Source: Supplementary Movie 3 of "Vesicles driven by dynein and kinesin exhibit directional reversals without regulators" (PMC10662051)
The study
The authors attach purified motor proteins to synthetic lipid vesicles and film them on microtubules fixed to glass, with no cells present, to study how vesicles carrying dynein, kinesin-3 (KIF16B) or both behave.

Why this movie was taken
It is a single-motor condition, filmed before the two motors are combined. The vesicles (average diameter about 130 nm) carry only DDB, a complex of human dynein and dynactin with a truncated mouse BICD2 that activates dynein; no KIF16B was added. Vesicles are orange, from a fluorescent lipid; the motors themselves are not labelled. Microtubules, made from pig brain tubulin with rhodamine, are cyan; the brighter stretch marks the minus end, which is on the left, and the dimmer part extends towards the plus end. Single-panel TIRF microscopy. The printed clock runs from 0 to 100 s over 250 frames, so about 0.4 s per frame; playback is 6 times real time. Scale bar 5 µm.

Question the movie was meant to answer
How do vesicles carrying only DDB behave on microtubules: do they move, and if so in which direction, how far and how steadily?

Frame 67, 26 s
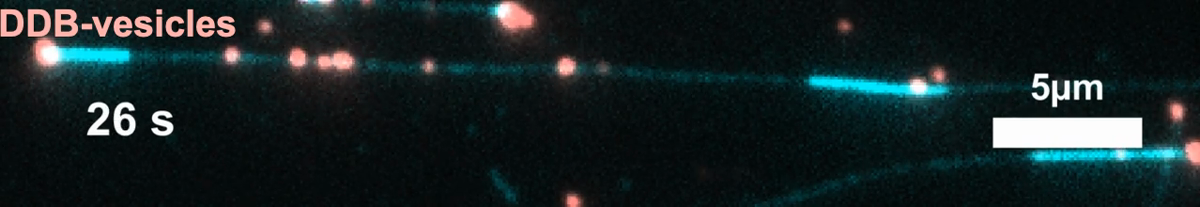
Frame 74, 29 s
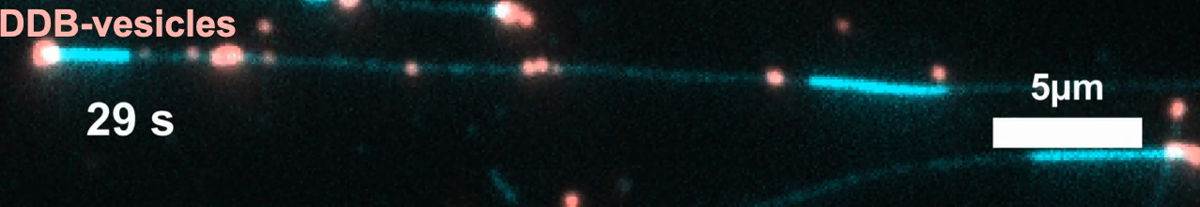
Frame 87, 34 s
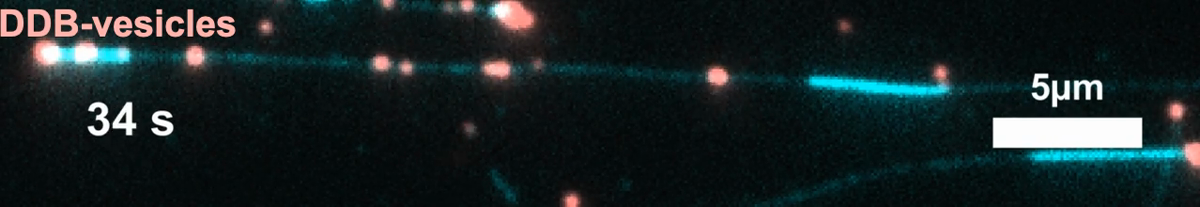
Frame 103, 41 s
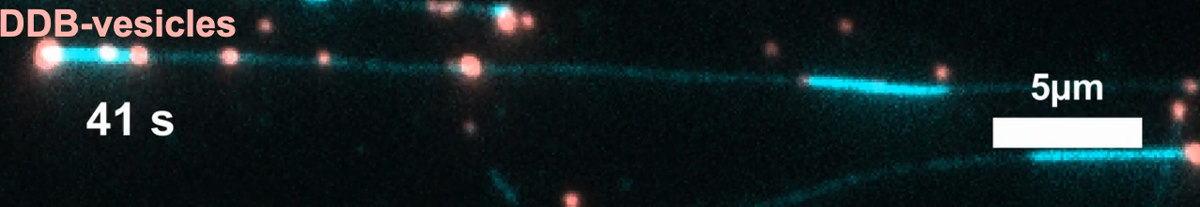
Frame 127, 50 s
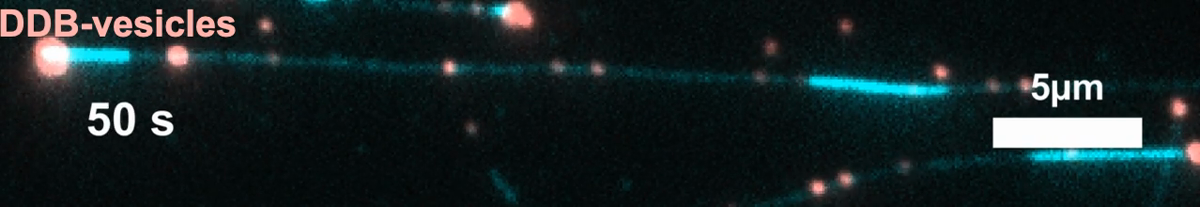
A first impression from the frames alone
A halted DDB vesicle is shifted forward by a passing vesicle, then slips slowly back toward the plus end before it restarts. Seen: the small vesicle holds one site at 37 and 40 s. It overlaps a bright arriving vesicle at 41 s. At 42 s, as the bright one leaves, it lies about 0.3 µm nearer the minus end. At 45 and 48 s it has moved back toward the plus end by about 0.2 µm in total over roughly 5.6 s (about 40 nm/s), most of the way to its first site. By 50 s a vesicle is on the minus-end side of that site, fitting a restart. Neighbouring glass-bound spots and background specks stay put over the same frames, so stage drift is unlikely. My earlier notes treated this 13 s hold as stationary. Inference: with no kinesin present, a slow plus-end slip could be elastic relaxation of a vesicle anchored by one gripping dynein after being pulled forward, a membrane or protein tether, or backward slipping of weakly bound, non-stepping motors. Relaxation over seconds is slow for a simple spring, so a series of slipping or rebinding events seems likelier.

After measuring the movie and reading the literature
Halted vesicle nudged by passer hops back
One stalled dynein-carrying vesicle lay about 0.3 µm further forward just after a brighter vesicle passed it, then went most of the way back in two quick hops rather than a slow slide; whether the passing caused this is untested.

First, what could not be tested: Movie 3 is the only DDB-vesicle movie, the motors are unlabelled, and this is one event. Cause and mechanism are therefore inference.

The vesicles carry only dynein complexes, so steady plus-end transport is not expected. The first reader saw a halted vesicle shifted forward by a passing one, then sliding slowly back. The shift and return are in the pixels; the slow slide is not.

Frame-by-frame fits put the halted vesicle at about 477 px through frames 90-100, and a faint vesicle passing at 97-99 leaves it unmoved. A much brighter vesicle then covers it. In the overlap, which is saturated and model-dependent, the trailing fitted component lies progressively nearer the minus end. At frame 107, when the passer clears, the small vesicle is at 467.4, about 330 nm forward. One frame later it is at 472.1. It stays at about 471.5 for 3 s, jumps about 105 nm to 475 at frame 116, flickers back at 120, and restarts at 122, having recovered about 260 nm.

The microtubule channel shifts by 0.2 px or less. One far glass-bound spot creeps about 100 nm over frames 96-111, without matching steps. An artificial spot pasted beside real bright vesicles is misplaced by less than 0.1 px on average at the frame-107 spacing. Brightness of both vesicles is nearly the same before and after, so they are probably the same objects, though exchange within the overlap remains possible.

Is passing the cause? Weakly supported. A return of 80 nm or more followed 3 of 14 passes, counting the target; 11 of 14 did not show one. None of 51 undisturbed windows exceeded 65 nm, but these overlap and come from few halts. Against causation, a halted KIF16B vesicle in Movie 4 moved about 170 nm and came back with no passer seen, the target hops unprompted late in its pause, and other halted spots crept 80-150 nm plus-endwards.

My best reading, a little under even odds, is a vesicle weakly held by dynein, carried forward in contact, then hopping back by detaching and rebinding. The main rival is an ordinary diffusive pause coinciding with the pass.

The paper already plots plus-end motion of these vesicles: Fig. 2b's positive tail, reversal tracks in Fig. 3b attributed to diffusive DDB, and pause velocities up to nearly +0.1 µm/s in Supplementary Fig. 4. It excludes collision-slowed tracks. Figs 1, 5, 6 and other supplement pages were not opened. Six searches of titles and openings found no matching event, and no outside paper was opened. This is a modest single case of known behaviour with an unproven trigger.

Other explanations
1. Spontaneous diffusive or hopping pause that coincided with the pass (about 30%). For: the paper attributes DDB reversal tracks to partly diffusive DDB; the target hops at 116-121; the Movie 4 excursion had no passer seen; in Movie 3 a halted spot at x390 crept +81 nm over frames 11-25 and a bright cluster at x191 moved about +147 nm over 81-93. Against: the target was still at 90-100, and undisturbed windows never exceeded +65 nm.

2. Identity exchange: the spot left behind came from the bright passer (about 15%). For: about 5 saturated frames, and the passer could be a cluster. Against: signal of the small spot (33-36k, then 32-37k) and of the passer (about 83-99k, then 90-100k) is nearly unchanged. Even then the spot seen at 107 does step back.

3. Membrane or protein tether to the passer that snaps (about 7%). For: the single-frame return as the passer leaves. Against: no bridge resolved.

4. Smooth elastic relaxation or slow 40 nm/s slip: contradicted by the jumps and plateau, though two springs in series or a fast relaxation under 0.4 s cannot be timed.

5. Fit bias, drift or display artefact for the whole effect (about 3%): checks speak against it.

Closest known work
Nearest paper opened, and the only one opened: PMC10662051, the source (passages). Same vesicles; plus-end motion in DDB-only vesicles is plotted and called diffusive; collision-slowed tracks are excluded. Left as new: the timing of a forward displacement with a pass and a stepwise return, in one vesicle.

Not opened, search abstracts only, so leads and not tests:
PMC4674899: dynein-driven endosomes stall under an elastic optical tether and detach, in neurons.
PMC6659695: dynein binds more strongly under backward than forward load; relevant to a forward push loosening the grip.
PMC12937800: pauses as active motor-driven states; intracellular, no passing mentioned.
PMC11526910: 120 nm liposomes driven by kinesin-1; no passing mentioned.
None of the openings returned by the six searches described a halted vesicle moved by a passer and returning.

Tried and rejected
- Drift: 0.2 px or less in the microtubule channel; spot B has no matching step; spot G creeps about 100 nm without steps.
- Duplicate frames: none.
- Fit bias from the departing vesicle: measured by pasting a spot, too small.
- Slow continuous slip: contradicted by jumps and plateaus.
- General rule that passing causes a return: not established, 3 of 14 passes including the target. The a check event list was cut off at frame 148 by the output limit.
- Left out as unclear: frame 64 (+136 nm; no clean 'before' position); frames 36-39 at x488 (+166 nm; a second vesicle is close); frames 47-53 at x148 (about -170 then +85 nm; too close to its passer).
- Frames 137-143 (235 nm) lie where two vesicles cross and I read it as a linking error; the x945 spot (108 nm) is a fixed spot near the track.

